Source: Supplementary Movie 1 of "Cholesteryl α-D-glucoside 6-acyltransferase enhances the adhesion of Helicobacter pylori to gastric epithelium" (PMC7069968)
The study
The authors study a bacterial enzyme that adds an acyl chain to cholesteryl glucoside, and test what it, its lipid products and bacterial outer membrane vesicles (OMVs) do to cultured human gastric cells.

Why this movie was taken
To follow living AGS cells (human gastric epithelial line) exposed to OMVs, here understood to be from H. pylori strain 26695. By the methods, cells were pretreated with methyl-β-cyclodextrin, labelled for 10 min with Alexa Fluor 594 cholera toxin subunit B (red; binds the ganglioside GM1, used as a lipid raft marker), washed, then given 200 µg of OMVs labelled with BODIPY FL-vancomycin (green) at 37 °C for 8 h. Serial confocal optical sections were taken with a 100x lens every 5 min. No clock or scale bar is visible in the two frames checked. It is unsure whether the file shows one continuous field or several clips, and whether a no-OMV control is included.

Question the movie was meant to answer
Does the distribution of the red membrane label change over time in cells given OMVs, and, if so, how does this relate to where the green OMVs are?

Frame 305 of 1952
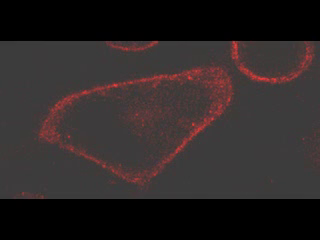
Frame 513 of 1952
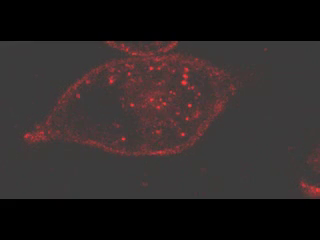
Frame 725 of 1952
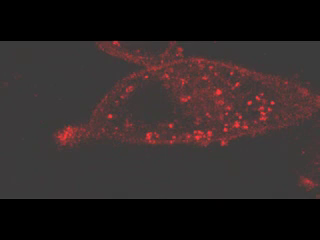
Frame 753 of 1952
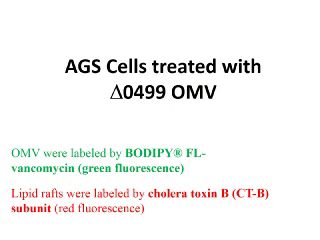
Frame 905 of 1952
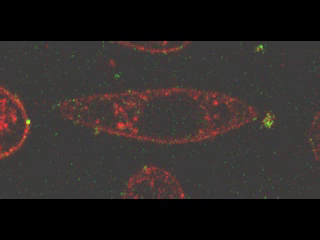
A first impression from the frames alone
GM1 enrichment may follow migration polarity rather than OMV type. Seen: the two cells that translocate both concentrate toxin label toward the rear. The control forms a bright tail knob. The 26695 cell fills its trailing tip and extends its band rearward. The Δ0499 cell stretches at both ends without moving its nucleus and forms neither. Known: in migrating leukocytes, GM1 can segregate to the rear or uropod. Inference: the one cell without enrichment is also the one that did not migrate, so polarity is confounded with the acyltransferase genotype. The 26695 cell still has far more label, so OMVs could amplify a pre-existing rear polarity.

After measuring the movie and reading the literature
Toxin label at the back of moving cells
In a film of three gastric cells, one per treatment, the two that moved were brighter at the trailing tip than at the other end, but without a general membrane dye or more cells the film cannot show whether movement or the bacterial vesicles decides where the label goes.

The deciding tests cannot be run on this file: many tracked cells per condition, a membrane reference dye, and blocked migration. There are three main cells, one per treatment.

The first reader proposed that toxin-labelled GM1 gathers at the back of crawling cells, so the Δ0499-OMV cell may lack enrichment because it stood still and not because the OMVs lacked an acyltransferase. The motility description is right: control and 26695 cells translocate, the Δ0499 nucleus does not. In 2 of 2 moving cells the trailing tip is brighter than the other end, but only 1 of 2 gains label there relative to the rest of the cell.

That one is the control. Its nucleus drifts left, then right, and the left/right tip ratio goes from about 1 or below to 1.4-1.6 and later 2 or more, at every mask threshold tried. Just before the turn to late, the new rear rises from 1.16 to 1.76 of the cell mean and the new front falls from 1.23 to 0.73. Against a clean reading, the same tip stood at 1.64 in the first image, before it was a rear, and while the cell drifted left its trailing end was barely brighter. A tapered tail and a thin front could do this with any membrane dye; that is inference, untested.

The 26695 cell goes against the proposal. Its rear tip is bright from the first image and loses relative brightness, 1.6 to 1.2, also in a fixed window. Saturation may hide some gain. Its lower band lengthens because its rear end stays nearly fixed on the dish while the nucleus advances. Much label is in vesicles, including a large cluster ahead of the nucleus, and the front leaves the field.

The still Δ0499 cell drifts from 1.42 to 0.62 in tip ratio, so modest asymmetry does not mark migration.

The other movie is an animation. No passage found in the paper treats migration; it credits clustering to sites of 26695 OMV attachment. Its fixed fields show more label with 26695 OMVs, and round KATO III cells do too, which polarity alone does not readily explain. Yet a fixed ΔCGAT-OMV cell has a GM1-bright pole.

Rear GM1 is known in migrating myoblasts; ECV304 epithelial cells put it in front. The confounding caution is sound for this movie. The positive claim is undecided: I give true rear segregation about 0.25 and ordinary shape and trafficking effects about 0.6. Interest is low.

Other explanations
(1) True GM1 segregation to the rear of migrating AGS cells, independent of OMVs, about 0.25. For: the control's ratio changes sign around its turn; precedent in myoblasts. Against: no membrane reference dye; the 26695 cell shows no relative gain; during the control's leftward drift the trailing right end was barely brighter; ECV304 epithelial cells show the opposite polarity.
(2) CGAT-dependent raft clustering, the authors' view: about 0.6 as a contributor to total label, about 0.1 as the cause of rear position. For: Fig. 3d fields are brightest with 26695 OMV. Against as cause of position: the OMV-free control makes a knob (1 of 1), and a fixed ΔCGAT-OMV cell in Fig. 4b has a GM1-bright pole. Clips also start at different label levels (mean excess red 21, 20, 40), so the amount difference precedes the filmed change.
(3) OMVs amplify an existing rear polarity, about 0.1. For: thick band in the moving 26695 cell. Against: band and vesicles are also lateral and ahead of the nucleus; relative rear-tip label falls.
(4) Stage drift, under 0.05. Against: static debris, early interval only.
(5) Focus, gain or saturation: likely contributes to absolute 26695 values; in-plane label rises in all 3 clips although unbound dye was washed out. Untested: raw data and z-stacks are not in the file.
(Percentages for 2 and 5 are contributions and overlap the others.)

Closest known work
PMC9953279 (passages opened), the nearest: migrating C2C12 myoblasts have about 5-fold more GM1-enriched domains at the trailing edge, cholesterol/sphingomyelin at the front. Same: GM1 at the rear of a migrating cell, cholera toxin B among the probes. Differs: muscle cells, many cells, triple labelling, no H. pylori. Left as new: only that one OMV-free AGS cell shows a tip asymmetry arising around a turn, cause untested. It cites rear GM1 in T lymphocytes (Gómez-Moutón 2001, not opened).
PMC3846482 (passages opened): ECV304 epithelial cells, GM1 polarises toward the LEADING edge after wounding. Same ligand; opposite direction.
PMC7069968 (source, opened): GM1 clustering attributed to CGAT/OMVs; no polarity discussion found.
PMC10741634 (abstract opening only): Piezo1 clusters at the front of migrating myoblasts.
PMC3323582 (abstract opening only): caveolin-1 rear accumulation in metastatic cells.

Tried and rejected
My first reading, that the control asymmetry is mainly front dimming, was rejected: it holds against frame 305 but not against the images just before the turn, where rear gain matters as much or more. First loose masks took in halo and neighbours. Early 26695 masks missed the rear (frames 1505, 1537, 1565, 1597; three still) and were redone; band extents, nuclear front and saturation come from a check. Early Δ0499 right-tip ratio (up to 2.2) was inflated by the green clump; masked, it was 1.4. Rim-by-thirds ratios gave no steady rear gradient (control 0.87-1.44). A front/rear ratio for the whole 26695 cell was abandoned because the front is cropped. Searches for H. pylori with AGS motility or rear GM1 gave no match in the listed results. Neighbouring cells are too cropped to score.

